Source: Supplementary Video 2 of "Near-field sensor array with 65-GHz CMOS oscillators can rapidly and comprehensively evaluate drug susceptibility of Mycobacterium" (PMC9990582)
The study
The authors develop a 65-GHz near-field sensor array that reads changes in dielectric constant within about 15 µm of its surface, and test it for drug susceptibility testing of slow-growing mycobacteria. They use Mycobacterium bovis BCG (Tokyo strain) as a model for the tuberculosis bacterium.

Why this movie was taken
The sensor reads only what lies close to its surface, so the authors compared ways of culturing a small droplet, with or without a layer of oxygen-saturated fluorocarbon sealing it. This movie is the culture without fluorocarbon; Supplementary Video 1 is the sealed one. About 5000 CFU of BCG in 5 µl of MGIT medium in a covered glass dish, 37 °C, no drug. Single panel, transmitted light on an inverted microscope, 20× objective, no fluorescent marker. Images were taken every 10 min for 168 h; this file has about 101 frames, so probably about 100 min per frame (inferred). No clock is printed. Scale bar 10 µm.

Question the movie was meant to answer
How do the bacteria grow, and what happens to their position and arrangement over time, in a culture without the fluorocarbon seal?

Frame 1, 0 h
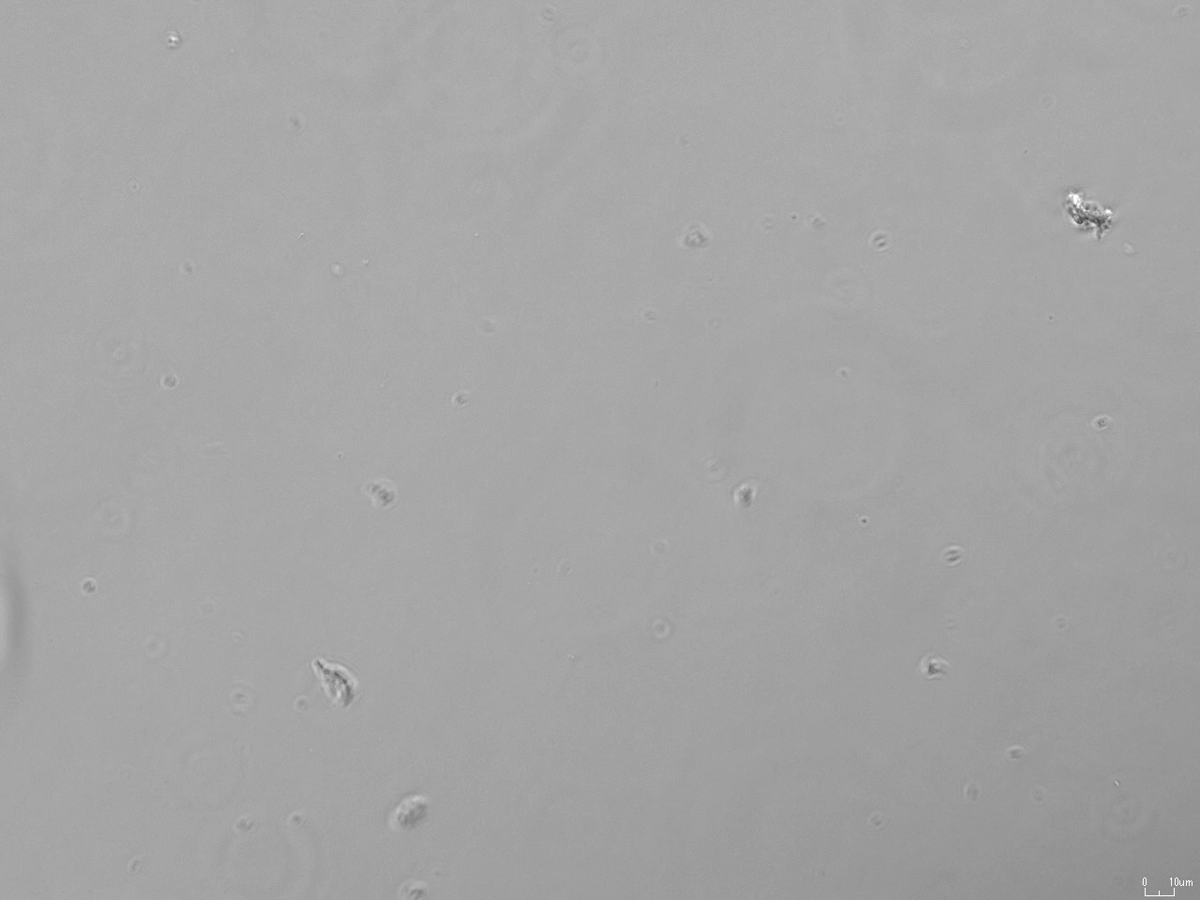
BCG is a non-motile, strictly aerobic rod that elongates from its poles and, in other cultures, needs about 18-24 h to double (PMC12065818). Its mycolic-acid envelope makes it waxy and hydrophobic, so daughter cells tend to stay stuck together, and in many cultures they build clumps or cords or gather as a film at the air-liquid surface. In this 5 µl drop of MGIT medium, the cells draw oxygen from the air above through a thin liquid layer. Because they cannot swim, their position will depend on settling, adhesion, flow in the drop, surface tension and the push of their own growth. The movie probes whether the growing bacteria stay near the bottom, where a sensor reading only about 15 µm deep could detect them.

The inoculum is now sparse and dispersed, with no established colonies. Short rods or paired rods a few micrometres long lie alone, and a few compact aggregates, the largest about 20 µm long, were probably carried over as clumps, though the most refractile one could be debris. Some particles are sharp while others are blurred rings, so the bacteria probably sit at several depths and have not all settled. One frame cannot show which are viable.

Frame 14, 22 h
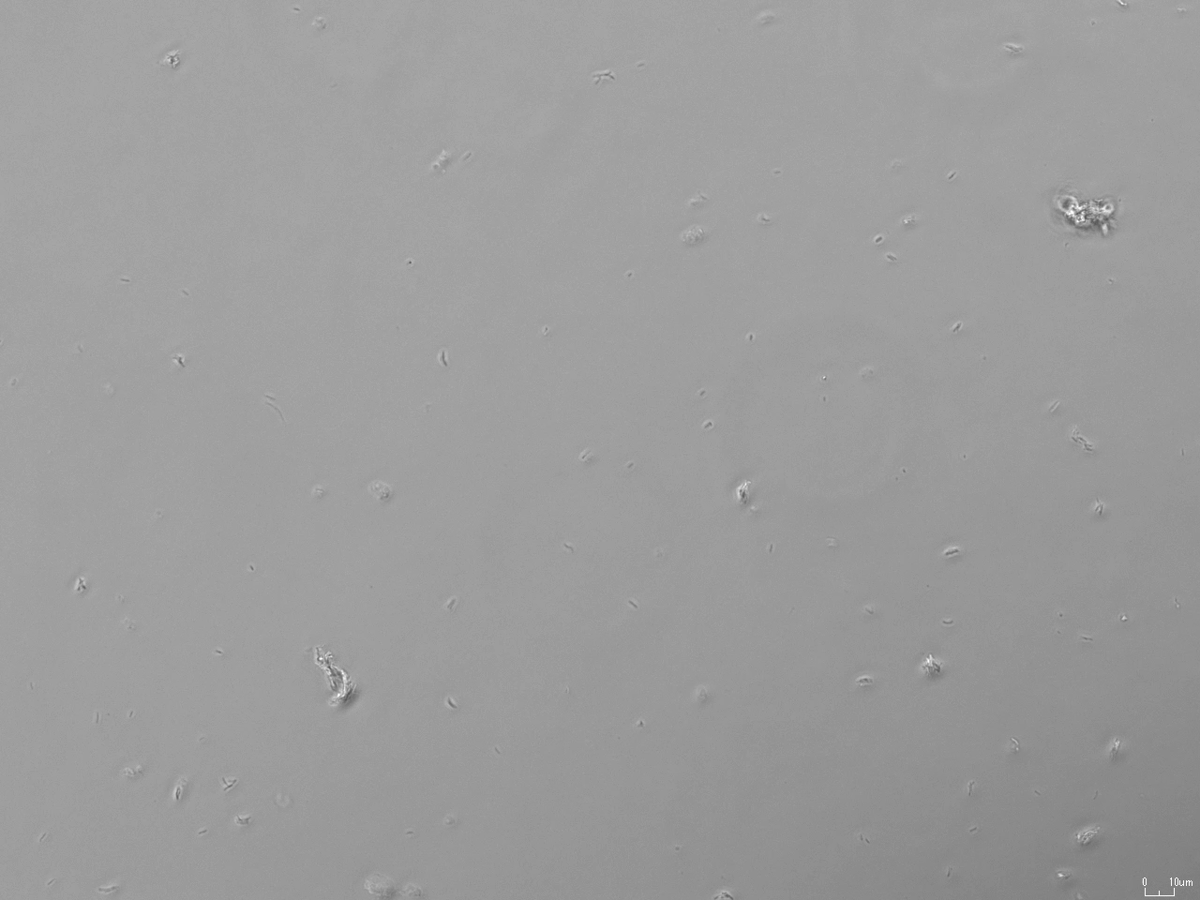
The bacteria have mostly sedimented onto the floor of the drop, and only some are yet held there, while growth is only beginning to be detectable. Distinct cells and small groups rose from about 45 to 120 within the first 2 h, far too fast for BCG division, so the rise reflects rods and small clumps sinking to the floor, helped by a slightly sharper focus. The count then drifted back to about 100, partly through softer focus. About two-fifths of the small groups seen at 3 h still lay within 3 µm of the same spot at 22 h, as expected for non-motile, waxy cells adhering to glass; the others moved, left or blurred. Aggregates are not all anchored either: one shifted roughly 25 µm between 7 and 8 h and came to rest beside another, probably carried by weak flow.

By 22 h, individual rods, side-by-side pairs and small angled groups are clear, and several clumps have rougher, slightly spread edges, including the refractile one I thought might be debris. That would fit about one round of elongation and division with daughters staying attached, but sharper focus at 22 h also exposes such detail, so growth remains tentative.

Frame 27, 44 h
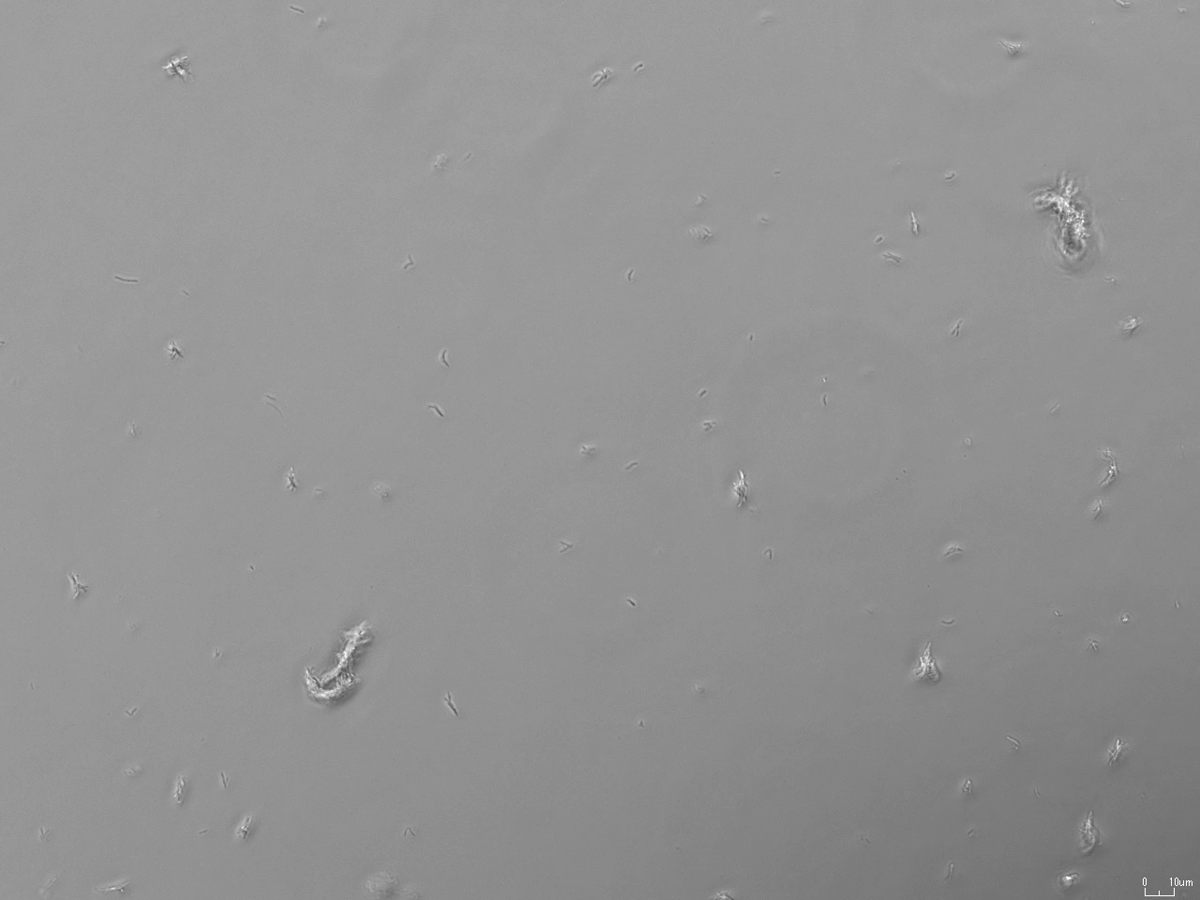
BCG is now clearly multiplying on the floor of the drop, and most daughters stay attached, so growth enlarges existing clusters more than it adds separate cells. That settles my earlier doubt: the refractile clump is bacterial, not just debris. The two largest aggregates lengthened from roughly 22-25 µm to more than 30 µm, and isolated rods became end-to-end pairs or V- and Y-shaped groups. Such angles fit the snapping division known in mycobacteria, where daughters remain hinged at one side. One compact clump developed a pointed projection from about 29-34 h, perhaps an early cord of cells aligned by their sticky, waxy surfaces.

Anchorage is loose. One large aggregate swung back and forth, and the other turned abruptly between 37 and 40 h. Reversals suggest weak flow pivoting them, with growth probably adding strain. Some small groups moved or disappeared, including a pair lost between 29 and 34 h, while others arrived, so cells are still exchanged with the liquid or neighbouring floor.

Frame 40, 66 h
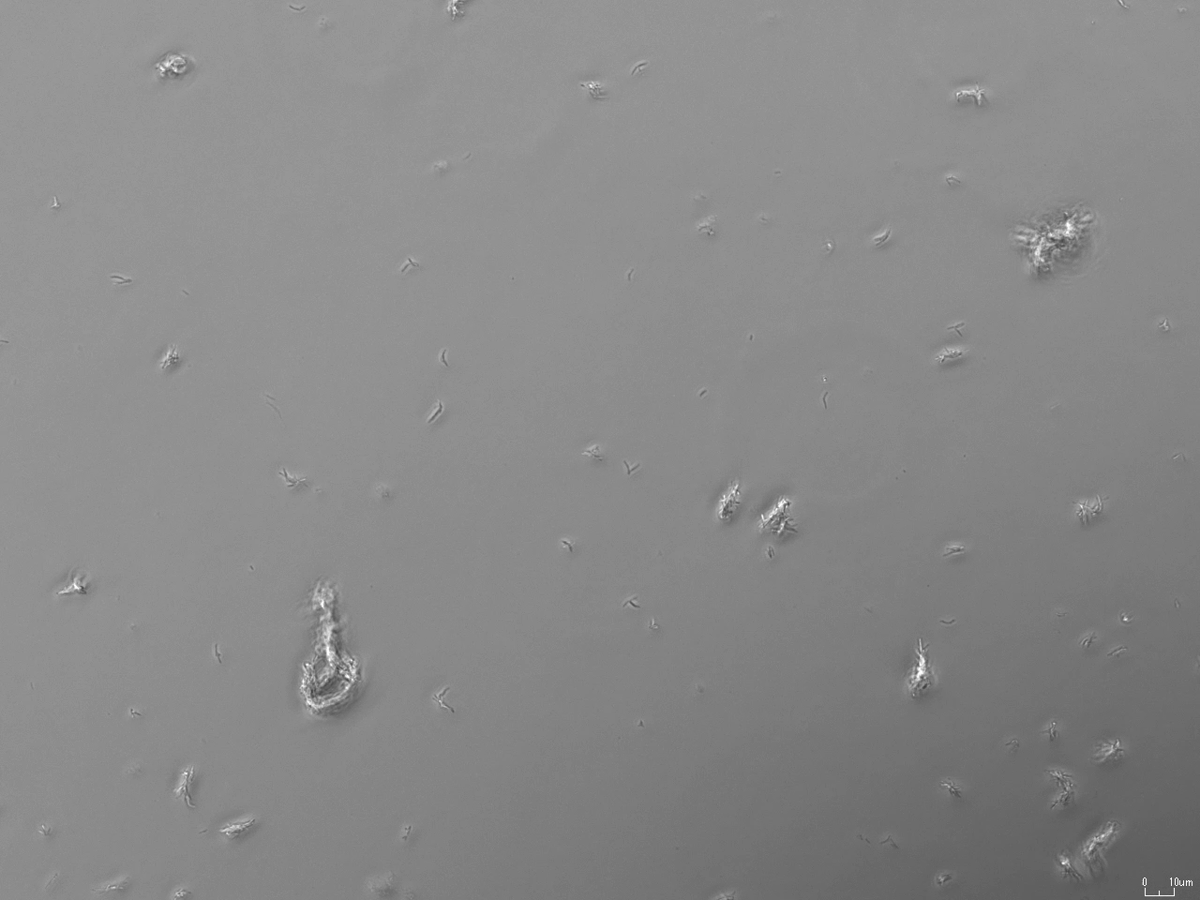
BCG growth and clump assembly are now working together: daughters stay attached, while separate groups also collide and sometimes stick. Isolated rods have become side-by-side pairs or V-shaped groups, but a few others scarcely changed over 22 h and may be dormant or dead. The hooked aggregate lengthened from about 34 to 45 µm while its curved end closed into a loop by 62 h, probably as growing, cohesive bundles bent and touched. The pointed clump grew to about 20 µm and kept its tip, strengthening the early-cord interpretation.

Joining was faster than growth. Two neighbouring groups linked between 44 and 47 h, then drew into a compact cluster by 62 h, probably through waxy surface adhesion. Contact does not always hold, however. A ready-made clump that lay beside the large refractile aggregate at 57 h was probably carried more than 100 µm in two jumps, touched the slender central clump at 60 h, and by 62 h lay apart from it. Flow is the likeliest carrier, since growth cannot move a clump that far in 3 h and settling should not carry it sideways, so local counts mix growth with transport. The large refractile aggregate also turned between 44 and 47 h.

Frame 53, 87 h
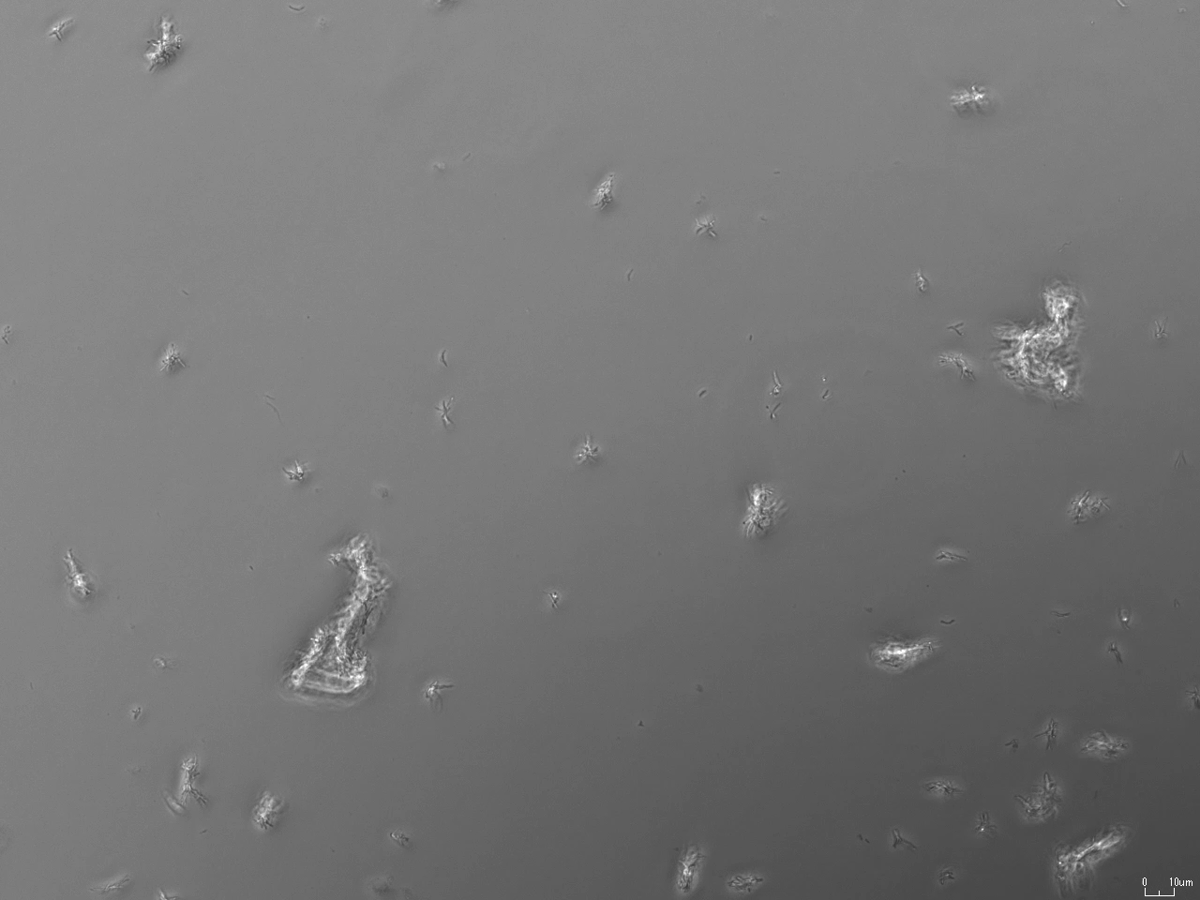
BCG is now growing mainly as cohesive clumps, and the larger ones are held so loosely that they slide and turn as whole units. The looped aggregate lengthened gradually from about 45 to 58 µm while its rounded loop opened into an angular frame with a straight, banded side, as if aligned bundles of attached daughters were stiffening and pushing outward. Small groups branched into star-like rosettes, yet several single rods and a V-shaped group hardly changed.

Movement came in jumps. The two central clumps parted rather than joined: between 66 and 69 h the slender one was carried about 75 µm away with its outline unchanged, stayed there turning until 84 h, then slid on toward the edge of view. The broader one shifted only a few micrometres, turned and remained. The pointed clump swung round between 79 and 81 h, and the largest aggregate on the opposite side from the looped one shifted about 36 µm between 82 and 84 h while neighbouring small groups stayed put. That selectivity suggests weak flow catching tall, poorly anchored clumps, rather than stage drift. The pointed clump's tip has not extended into a longer cord, so that interpretation remains tentative.

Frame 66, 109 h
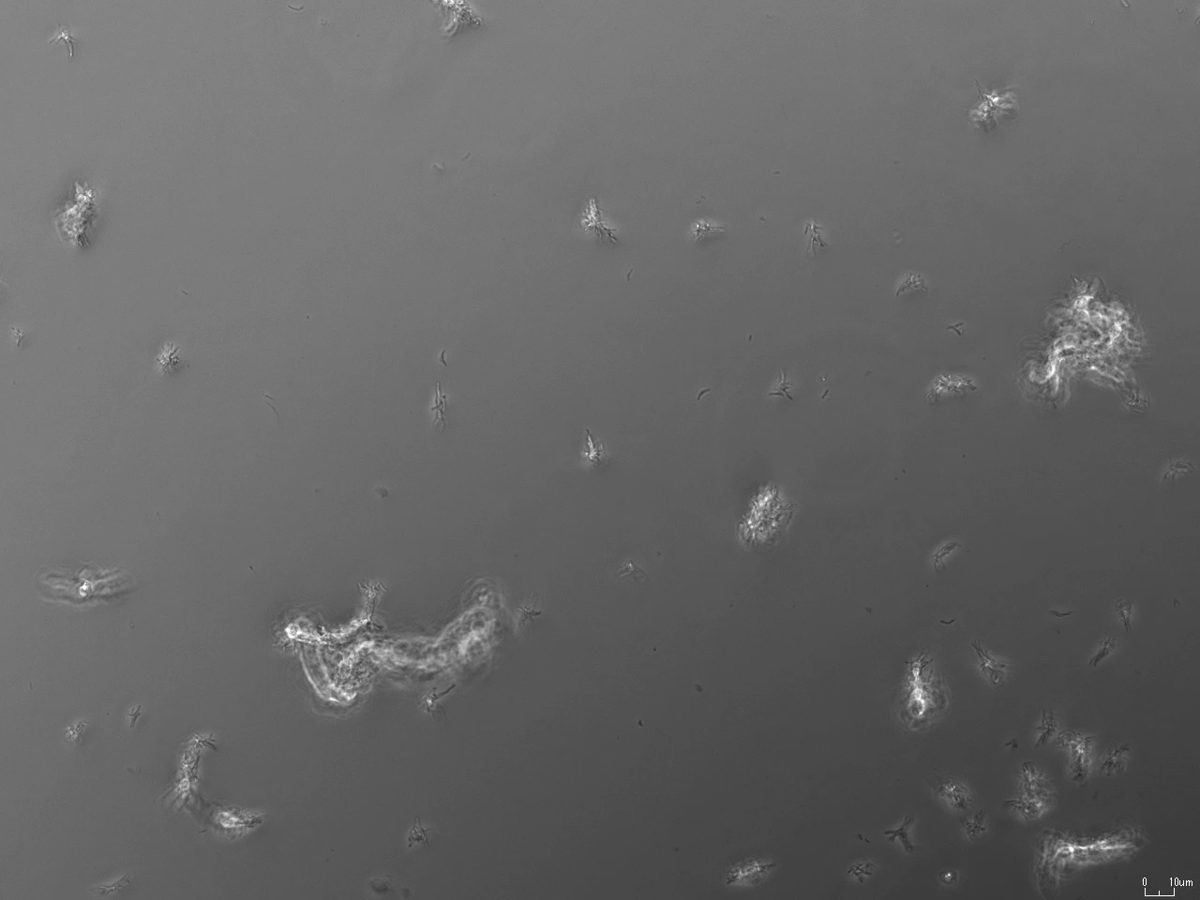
BCG is now growing into larger clumps faster than it is anchoring them, so the biggest colonies pivot and may partly leave the floor. The looped aggregate lengthened from about 58 to 80 µm and turned through roughly 45° about its angular end. It rotated about 20° as one stuck-together body between 87 and 89 h, then turned further between 99 and 102 h, when its long arm also became curved. It therefore moves mostly as a unit, but the arm can still flex. The arm is now blurred, so it probably rises above the focal plane, perhaps beyond a 15 µm sensing depth.

Weak flow probably still moves poorly attached clumps: one travelled about 60 µm in steps, mainly between 91 and 102 h, and the largest on the opposite side turned and shifted between 99 and 101 h. The slender clump that had left the centre disappeared at the edge of view by 96 h. Many single rods kept their places, and the remaining central clump simply enlarged where it was. The pointed clump held one orientation for most of the interval, then swung by roughly 90° between 108 and 109 h; it is now an elongated spindle about 30 µm long, so the early-cord interpretation stays open. Two neighbouring groups drew into a curved chain.

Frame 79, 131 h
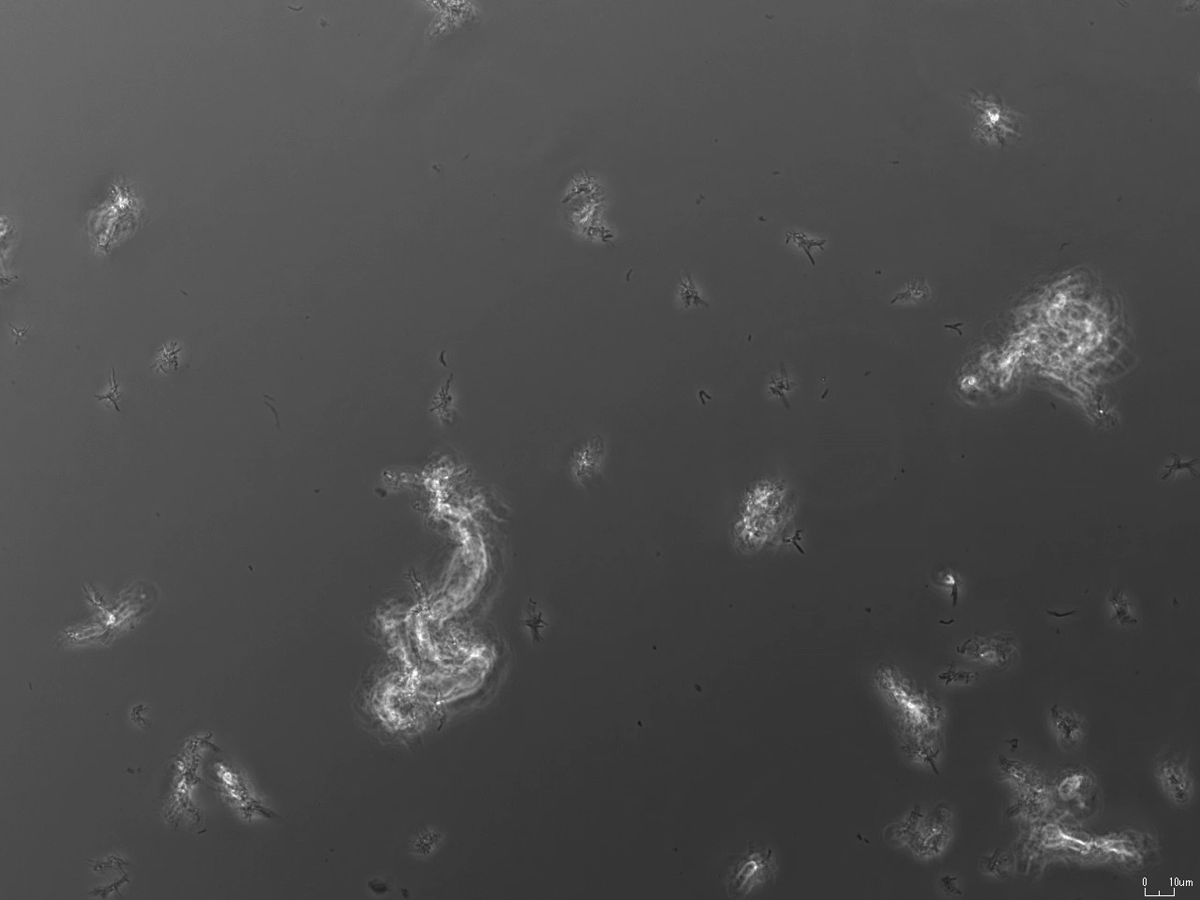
BCG is still enlarging as cohesive clumps, but transport and collision now rearrange them more visibly than growth does. The looped aggregate lengthened from about 80 to 100 µm as its open frame folded into a dense mass. It slid about 25-30 µm between 116 and 123 h, drifted back most of the way by 126 h, then swung about 40° between 126 and 128 h while largely keeping its S shape, so it probably turned as one stuck-together body in weak flow. A slide that reverses within hours cannot be growth. Its long arm returned to focus by 113 h, so the lifting I inferred earlier was temporary.

The large opposite aggregate joined a small refractile neighbour between 123 and 124 h, and several nearby clumps also linked into a branched mass. Adhesion can fail, however: the curved chain split between 113 and 116 h. Two small groups drifted against the pointed spindle by 113 h and drew away again by 114 h, and one was touching it again by 131 h. A separate two-armed clump beside the looped aggregate's angular end turned and showed a third arm by 128 h, perhaps one that had stood upright. Among the still-anchored single rods, one became V-shaped, suggesting late division, while others hardly changed. A small group vanished by 129 h, so local counts remain unreliable.

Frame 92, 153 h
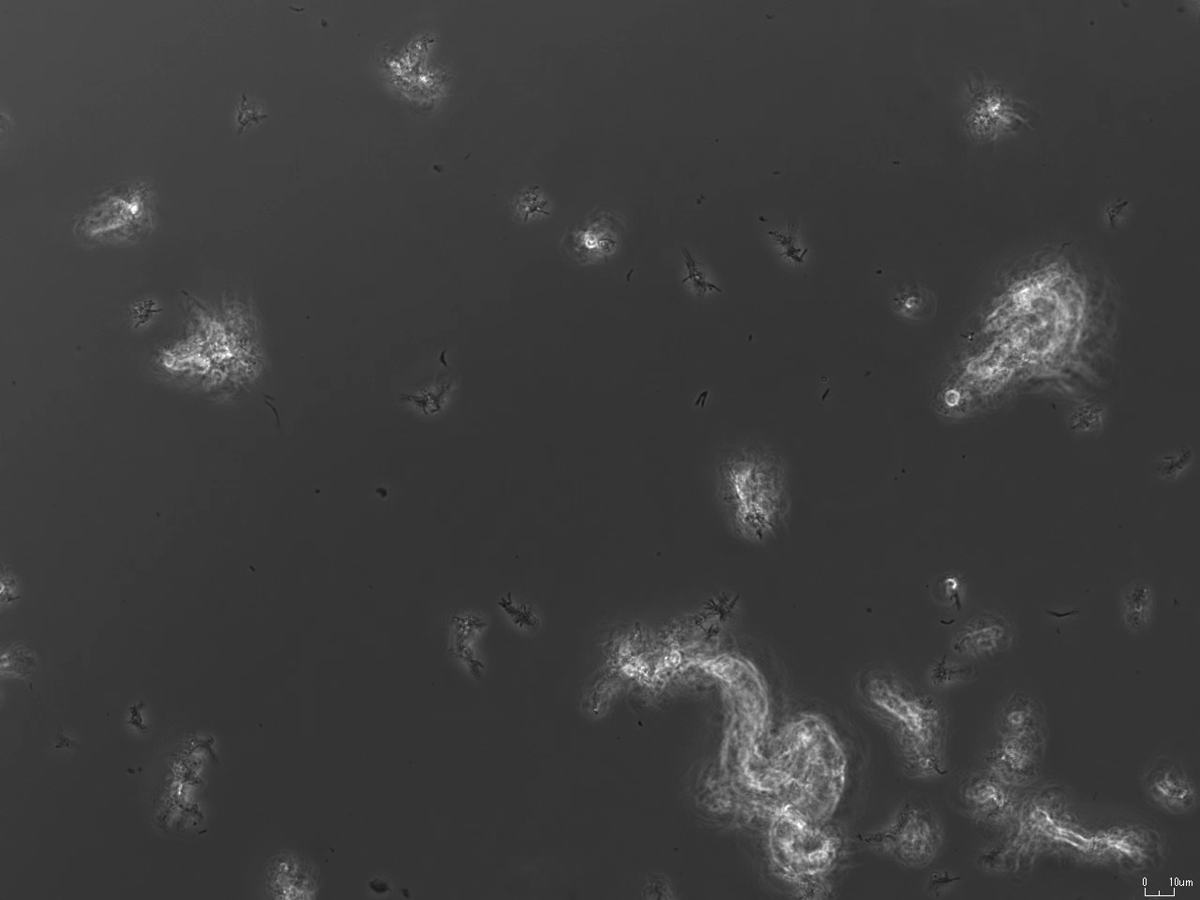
BCG now behaves like a loose, drifting population of cohesive clumps, with weak flow probably moving them much farther than growth does. The looped aggregate swung back about 30° between 133 and 134 h, returned most of the way by 139 h, then slid about 85 µm and turned between 146 and 150 h while keeping its S shape. It came to rest against two small rosettes that had drawn together by 146 h. It now spans about 120 µm, from about 100, having lengthened steadily up to 148 h, so growth probably supplies most of that gain. Its arm has fine lengthwise bands, as expected of aligned, stuck-together daughters.

Transport was selective again. A clump about 30 µm wide jumped in from the edge of view between 133 and 134 h and moved over a small rosette by 139 h; a similar rosette lies at its margin from 143 h, so it probably pushed that group aside rather than absorbing it. The three-armed clump was carried to the edge of view between 141 and 143 h, and one of a neighbouring pair slid away while its partner stayed. Anchored rods barely moved. The central clump gained about a fifth in projected area without travelling, a clearer sign of growth in place. The opposite aggregate reshaped between 138 and 141 h and drew away from a small rosette it had touched, but the refractile group joined to its tip stayed attached, so contacts differ in strength.

